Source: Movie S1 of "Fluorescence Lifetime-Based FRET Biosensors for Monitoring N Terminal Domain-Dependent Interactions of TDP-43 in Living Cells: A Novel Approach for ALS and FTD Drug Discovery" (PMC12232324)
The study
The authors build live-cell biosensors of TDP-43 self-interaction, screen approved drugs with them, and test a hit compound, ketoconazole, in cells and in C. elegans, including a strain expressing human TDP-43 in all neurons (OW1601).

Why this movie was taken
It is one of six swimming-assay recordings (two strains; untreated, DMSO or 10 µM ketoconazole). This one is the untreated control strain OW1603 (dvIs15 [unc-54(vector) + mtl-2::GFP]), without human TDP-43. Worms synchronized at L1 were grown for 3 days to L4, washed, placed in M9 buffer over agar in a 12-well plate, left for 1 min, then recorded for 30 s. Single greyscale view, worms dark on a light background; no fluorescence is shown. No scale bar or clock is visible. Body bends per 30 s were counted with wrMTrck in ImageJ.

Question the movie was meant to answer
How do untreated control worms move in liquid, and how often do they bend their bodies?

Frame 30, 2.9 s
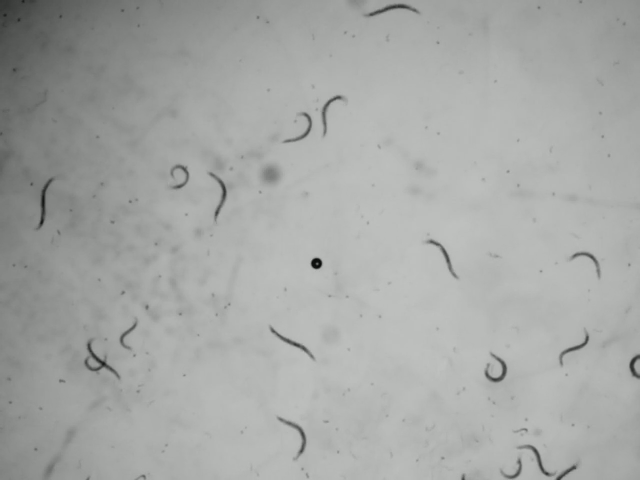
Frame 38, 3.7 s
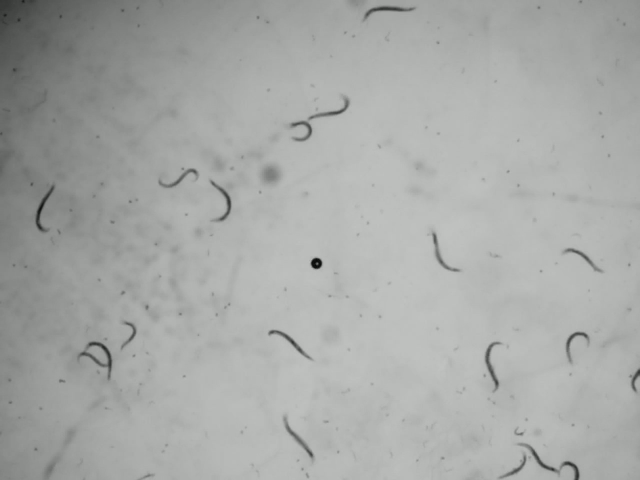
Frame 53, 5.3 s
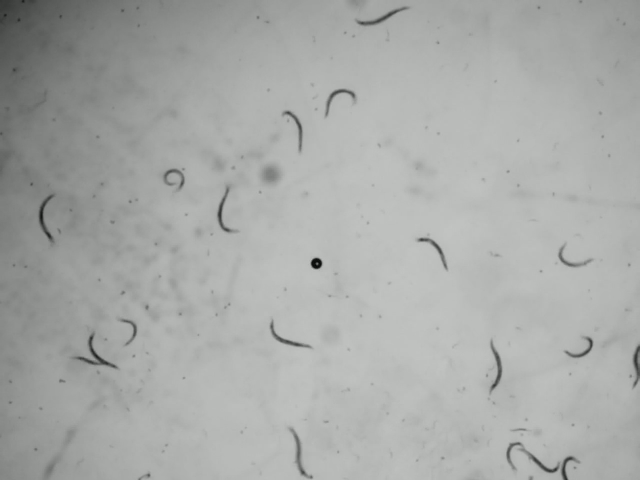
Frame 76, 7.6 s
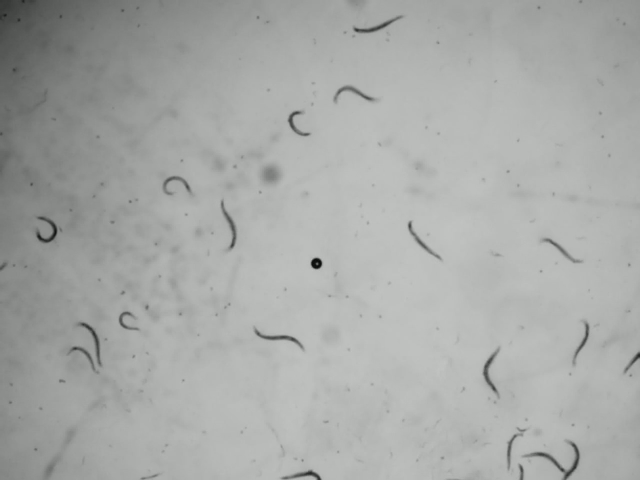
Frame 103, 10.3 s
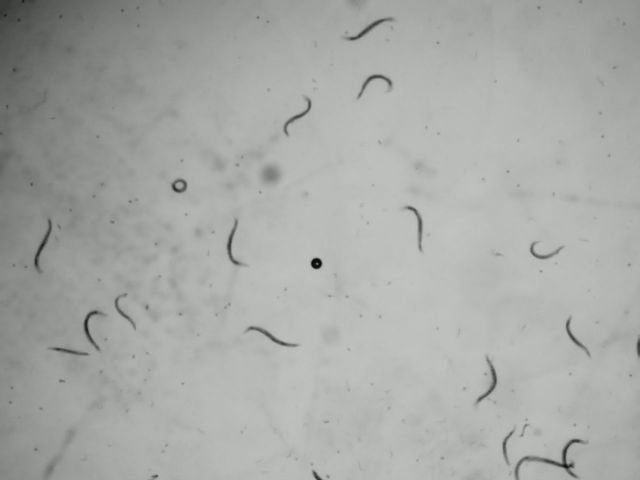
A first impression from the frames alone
Many coils end with the animal pointing or travelling in a new direction, so they look like reorientation turns in liquid. Seen in frames: the lower right worm is roughly horizontal at 1.6 s, a ring at 2.5 s and vertical by 3.3 s, and stays roughly vertical until about 19 s. The inner right-hand worm is near-vertical at 16.3 s, a ring at 17.1 s and horizontal at 18.0 s; a curl at 5.3 s also precedes a turn from horizontal to near-vertical. The top worm drifts sideways before its ring at 12.6-12.8 s, then lies vertically and drifts downward. The second worm moves toward the right before its ring at 13.5 s and back toward the left afterwards. The upper right swimmer drifts toward the centre before its ring at 12.6-12.8 s and toward the top afterwards. Established knowledge: crawling worms use deep omega turns to reorient. Inference: a similar command may be active in swimmers. The notes left open whether coils were turns or slow strokes and leaned toward slow strokes; heading change favours turns for this subset. It is not universal: the upper right swimmer's coil at about 21.9 s leaves its axis nearly unchanged, so two kinds of coil may exist.

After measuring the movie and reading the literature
Swimming worms curl up to change direction
In two recordings of control worms swimming in liquid, animals that curled tightly into a hook or ring usually swam off in a clearly new direction, turning towards the side to which the head had curled.

What cannot be tested comes first. These movies cannot show which neural command drives a coil, whether coils are ventral (no vulva is visible), or what happens in the TDP-43 animals, which move too slowly and overlap too much. What follows covers deep coils in control worms only.

These worms thrash with a cycle of about 1.1 s, in line with the roughly 52 bends per 30 s that the authors plot. Now and then a bend does not reverse on time. It goes on for about 1.2 s, the body closes into a hook or ring, and the head comes out pointing elsewhere. The first reader's examples are in the frames: the lower right worm goes from horizontal to vertical, the inner right worm from near-vertical to horizontal, the top worm from horizontal to vertical, and the upper right swimmer passes its head across its tail and leaves on the other side.

Direction of travel before and after a coil is the clean test, as it needs no head label. Of 22 measurable deep coils in ten worms, 21 changed travel by more than 30 degrees and 15 by more than 60; coil-free windows changed by a median of 19. In this movie the counts are 8 and 5 of 9. All seven worms with paired measures changed more across coils (p = 0.008). The turn went to the side of the head's curl in 19 of 19 unambiguous cases, and coils far from neighbours turned as much. Flow, drift or collisions would not do this.

Some results go the other way. One deep coil (track 14, frame 93) left travel unchanged, and that worm is missing from the paired test. Shallower coils are mixed, and those in the ketoconazole control hardly differ from ordinary swimming. The body-axis null test failed in this movie (p = 0.52), because one ring-forming worm defeated head-tail tracking. One DMSO worm supplies 7 of the 22 coils; without it the median is 64 degrees.

The supposed non-turning coil at 21.9 s was a smaller turn. Turn size rises smoothly with bend depth, so two kinds of coil are not shown. Most worms curl mainly to one side, which is only suggestive.

The source paper counts bends only. The finding is real but ordinary. Curling in swimmers is a standard score, swimming with omega turns is mentioned in print, the crawling version is well described, and a 2009 paper on turning in swimmers exists but could not be opened. At most, the depth-graded measurement in liquid is left as new.

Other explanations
1. Exaggerated slow strokes that are not a separate behaviour. For: turn size is graded with bend (axis medians 7, 7, 12, 23, 50 deg with rising bend; Spearman 0.46, n = 63) and bend depths form one long tail. Against, as a statement that no turn results: 21 of 22 deep coils turn. As a full alternative 9%; as the mechanics of the turn it is compatible with the best explanation.
2. Passive rotation by flow or drift. Against: still camera, coil-free windows change a median of only 19 deg, and turn side follows each worm's own curl. 1%.
3. Contact with a neighbour. Against: isolated coils turn as much (20 coils, median 77 deg). Only 2 of 22 had a neighbour within 15 px. 1%.
4. Tracking artefact (head-tail swap in a closed ring). Real for track 11, the second worm at frame 131 and DMSO track 3 near 216-225, but travel change needs no head label and the turns are visible by eye. 1%.

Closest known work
NEAREST OPENED: PMC4102393 (CeleST 2014, passages): swimming worms can 'stop and curl up' into an O or 6, scored as percent time curling; it also cites swim turning. Same posture in swimming; the passages read do not tie curls to heading.
PMC5030097 (Broekmans 2016, passages): crawling L4 worms; omega turns reorient to the ventral side, deeper delta turns overturn through it. Same: deep coils reorient, deeper ones more. Differs: on agar, dorsal and ventral sides known.
PMC9798981 (2022, passages): abstract speaks of worms 'randomly swimming with the omega turns'; text says omega turns switch direction. No coil-against-no-coil comparison in the passages read.
PMC10939432 (passages): swimming postures over development; no coil turns in passages read.
NOT READABLE: Srivastava, Clark & Samuel 2009, 'Temporal analysis of stochastic turning behavior of swimming C. elegans', PMC2724359 (known from title and citations). Probably the closest.
LEFT AS NEW at most: the per-coil travel change against matched windows and its grading with bend depth in liquid.

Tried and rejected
Repeated frames and camera drift; flow; contact with neighbours; one dominant worm. Body-axis null in this movie failed through end flips and was replaced by travel direction. Two kinds of coil: not supported, since the named exception turns too, though track 14 is one coil with unchanged travel. Ventral sidedness: not testable, no landmark. Shared omega-turn command: not testable here. TDP-43 comparison: not testable. Omega against delta classes in swimmers: body crossing seen in two coils, too few.

